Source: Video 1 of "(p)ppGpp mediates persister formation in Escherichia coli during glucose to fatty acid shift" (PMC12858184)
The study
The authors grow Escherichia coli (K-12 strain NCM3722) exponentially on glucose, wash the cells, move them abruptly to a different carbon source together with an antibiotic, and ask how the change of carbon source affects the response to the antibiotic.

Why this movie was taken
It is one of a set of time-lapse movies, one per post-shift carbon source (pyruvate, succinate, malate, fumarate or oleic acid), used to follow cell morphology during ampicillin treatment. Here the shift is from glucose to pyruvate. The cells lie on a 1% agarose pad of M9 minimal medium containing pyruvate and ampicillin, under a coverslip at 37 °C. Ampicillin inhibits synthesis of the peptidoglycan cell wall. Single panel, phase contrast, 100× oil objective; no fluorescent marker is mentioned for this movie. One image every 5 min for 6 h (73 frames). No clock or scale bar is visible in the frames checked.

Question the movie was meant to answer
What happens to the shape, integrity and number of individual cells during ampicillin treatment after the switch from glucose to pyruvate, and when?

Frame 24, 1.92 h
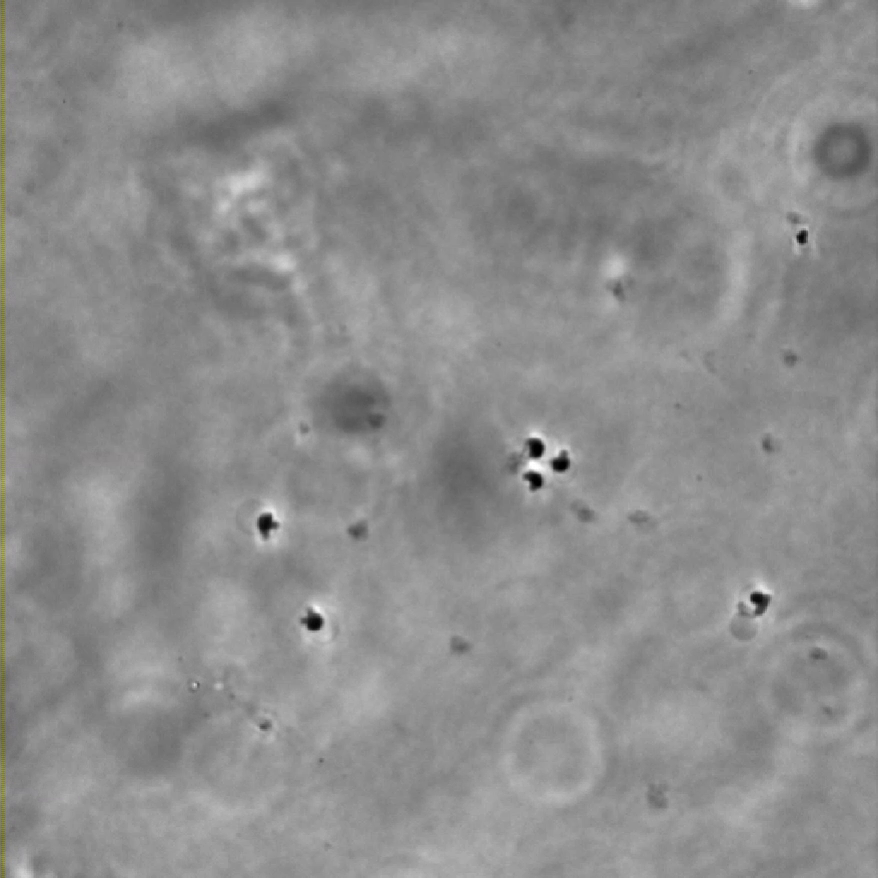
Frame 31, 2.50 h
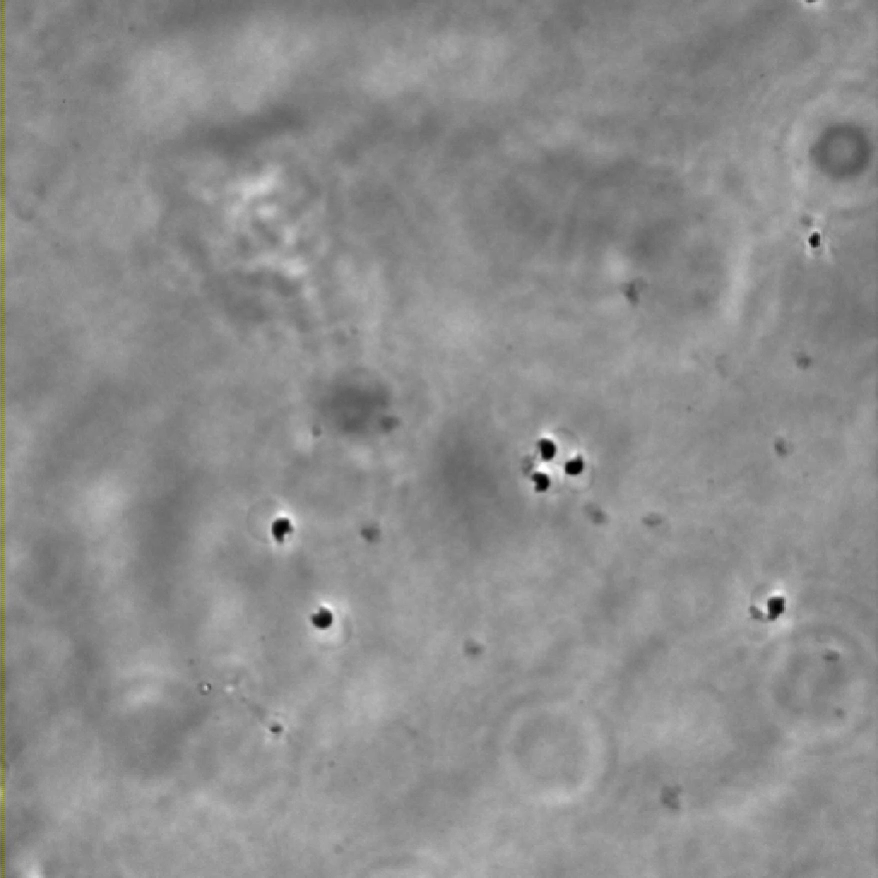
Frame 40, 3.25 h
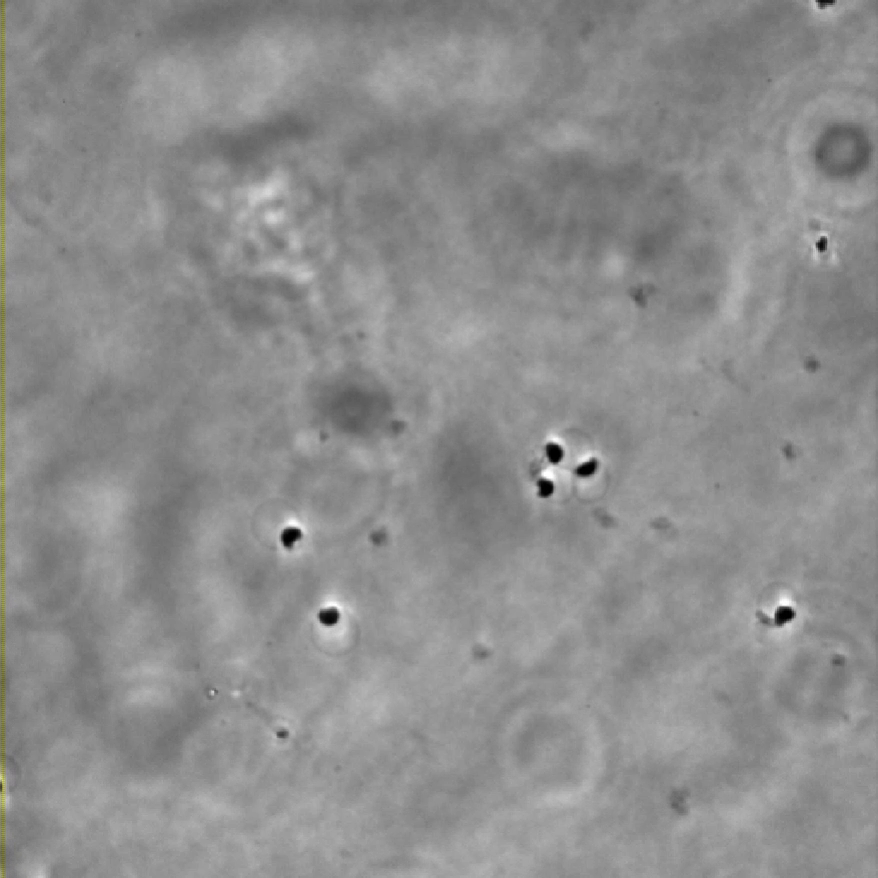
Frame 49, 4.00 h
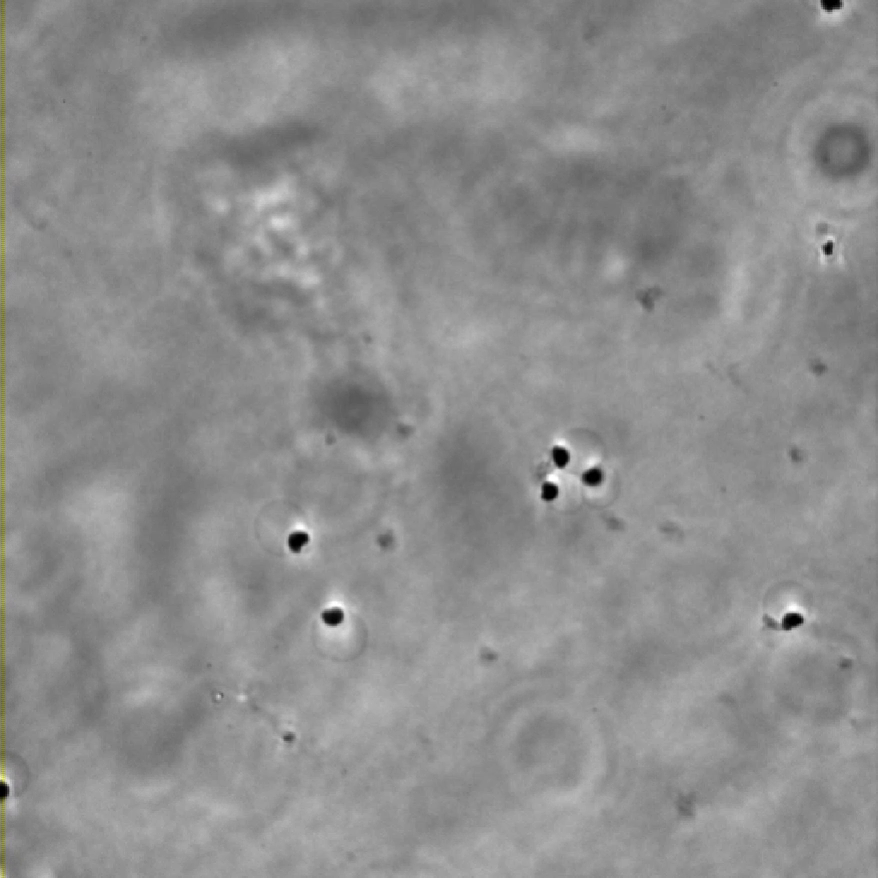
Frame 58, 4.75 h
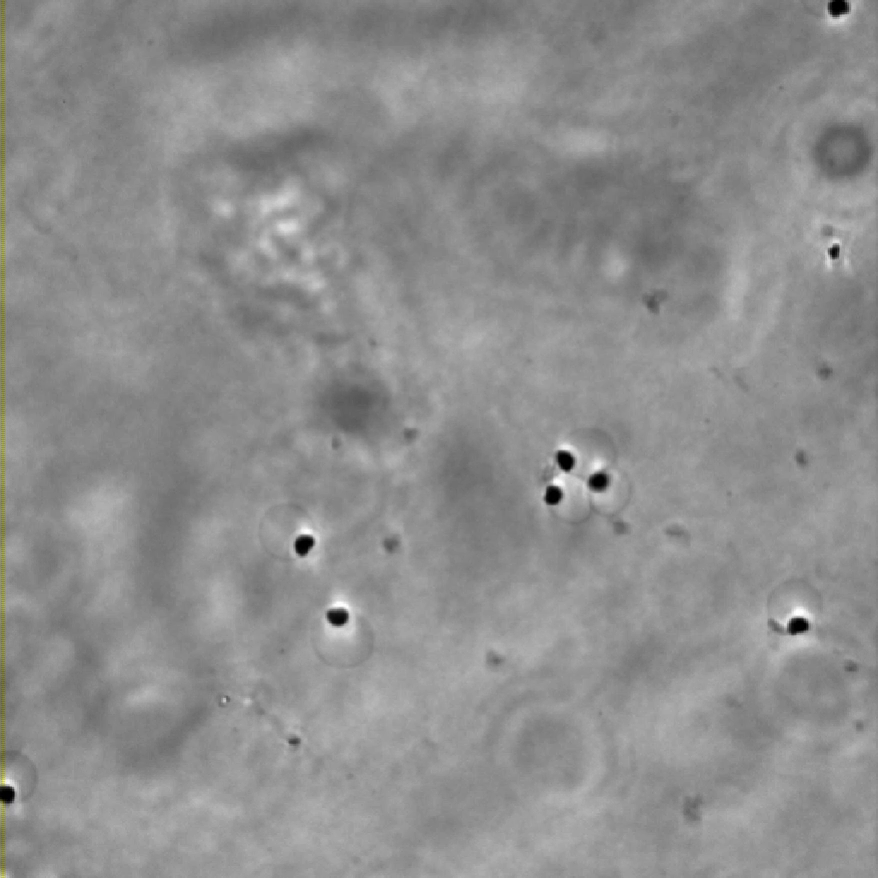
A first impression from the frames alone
No cell with a visible clear rim is seen to rupture. Seen: main-body rupture is frequent until about 0.83 h, then nearly stops. Rims become visible on the lone cells at about 1.3-1.5 h and later on the others. The single later emptying (1.50-1.58 h) was in a cell for which no rim had been recorded, while every rimmed body stays dark to 6.00 h. Inference: lifting of the outer membrane may be more than a by-product. Solutes in a swollen periplasm could reduce the osmotic difference across the inner membrane and so stop rupture. Alternatively, rims simply need time to appear, so only cells that already survived can show them (survivor bias).

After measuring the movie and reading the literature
Balloon-bearing bacteria last; losing the balloon isn't immediately fatal
In two movies of E. coli under ampicillin, none of the bodies with a visible clear balloon (6 in one movie, 11 in the other) was seen to burst while the balloon was present, but two bodies that lost their balloon became round and stayed intact for more than two hours, so a balloon is not needed moment to moment to prevent bursting.

The tests that would settle cause were not possible: there is no membrane or viability marker, no osmotic shift and no blinded age-matched comparison.

Ampicillin stops wall synthesis, so pressure pushes membranes out through wall defects and many cells burst. In the pyruvate movie most cells have emptied by about 0.8 h. Six bulged bodies remain. All six grow a thin clear rim, and 0 of 6 rupture by 6.00 h, about 25 rimmed cell-hours. The observation is correct.

This movie alone cannot say why. Rims appear only after the lysis wave, so only survivors can show them. The one later rupture, beside body C, is weak evidence: a bright cavity and strong halo could hide a rim there.

Of the other four movies, only the fumarate one can test it. There 0 of 11 rimmed bodies ruptured while rimmed. By the end 1 of 11 had emptied, after losing its rim, against 6 of 10 rimless bodies (p=0.024). Dropping specks and attached remnants gives p=0.063, and 4 of 10 rimless bodies survived. States were read by eye and a jump blurs some identities. Timing alone may not explain the association, but bulge age, size and cell state were not matched.

Two rim losses are more informative. One body became round between frames 47 and 48 (aspect 2.08 to 1.08) and stayed dark for the remaining 2.1 h. Another rounded between frames 36 and 37 (2.02 to 1.14), stayed dark for 2.5 h, then ruptured. Rounding suggests that the inner body had been slack and the balloon shared its load, as the first reader's osmotic idea would predict. Against a simple reading, the first body's area shrank again afterwards, and a body that kept its rim also drifted in shape. Long survival without a balloon makes a shield needed moment to moment unlikely.

The source paper reports only lysis, typically within 1-4 h; its text, Fig 1 and supplement do not describe or mark balloons. The nearest paper opened, PMC7991099, already shows vast periplasmic spaces, outer-membrane popping followed by lysis, and an outer-membrane role in preventing lysis. What is left is small: two spontaneous balloon losses survived for over 2 h on minimal medium, and one same-time comparison.

Verdict: real observation; survivor selection probably a major part; load sharing inferred, not tested; a new case of a known kind.

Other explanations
1. Pure survivor bias or intrinsic robustness, rim only a marker (0.3). For: rims follow the lysis wave; 2 of 2 bodies outlive rim loss by over 2 h. Against: 1/11 against 6/10 at the same movie time, though bulge age and size were not matched.
2. Necessary osmotic shield (0.1). For: the one once-rimmed body that ruptured had lost its rim; lysis after outer-membrane popping is published. Against: 2.1 h and 2.5 h survival without a rim.
3. Inert or dead bodies that no longer take up water (0.05 alone, could coexist). For: near-constant area in A, B and D; Fig 1B colony counts about 4-5 logs down by 4-6 h (liquid culture). Against: rims keep growing; E grows from 193 to 330 px.
4. Optical artefact (halo, refocus, drift): unlikely for the rims, since circle fits exceed controls and neighbouring rims persist when one vanishes; likely to hide early rims, as in the pair beside C.

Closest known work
PMC7991099 (opened by passages) is nearest: wall-inhibited E. coli become large and spherical with a vast periplasmic space, or L-forms; blocking outer-membrane synthesis makes the outer membrane pop and the cells lyse; it concludes that the outer membrane prevents lysis. Same: inflated periplasm, popping, protective role. Different: hypertonic rich medium, drug-perturbed outer membrane; in low Mg2+ a larger periplasm precedes lysis, the opposite association. Left as new: two spontaneous rim losses survived for over 2 h on minimal-medium pads, and one same-time rupture comparison.
PMC7264237 (opened by passages): outer membrane outgrows the inner in penicillin-treated enterobacterial spheroplasts, giving a large periplasm; no rupture-by-rim comparison.
PMC8372035 (opened by passages): bulge lifetime, turgor and osmotic stabilisation; its model keeps the membranes in contact.
PMC13712847 (opened by passages): Shewanella spheroplast tolerance; cites both membranes bearing turgor.
PMC9239154 and PMC9603335: search results only, not opened.

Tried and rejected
The main movie as a test of protection: one late rupture with unresolvable rim state, no power. Automatic linking across the Video 4 jump failed for several bodies; later fates were read from re-seeded montages. Circle fits unreliable in 3 of 21 cases. A volume gain on rim loss was rejected: the tabulated volumes assume a rod-like body, and a lens-like body would give none; area also fell again afterwards. Apparent recovery of #37 at frame 68 read as the neighbouring body moving into its place, an inference near the frame edge. A crumpled dark body at (518,60) in Video 4 looks like another rim loss but enters the field already crumpled, so it was not counted. No zero-difference frames in the main movie.

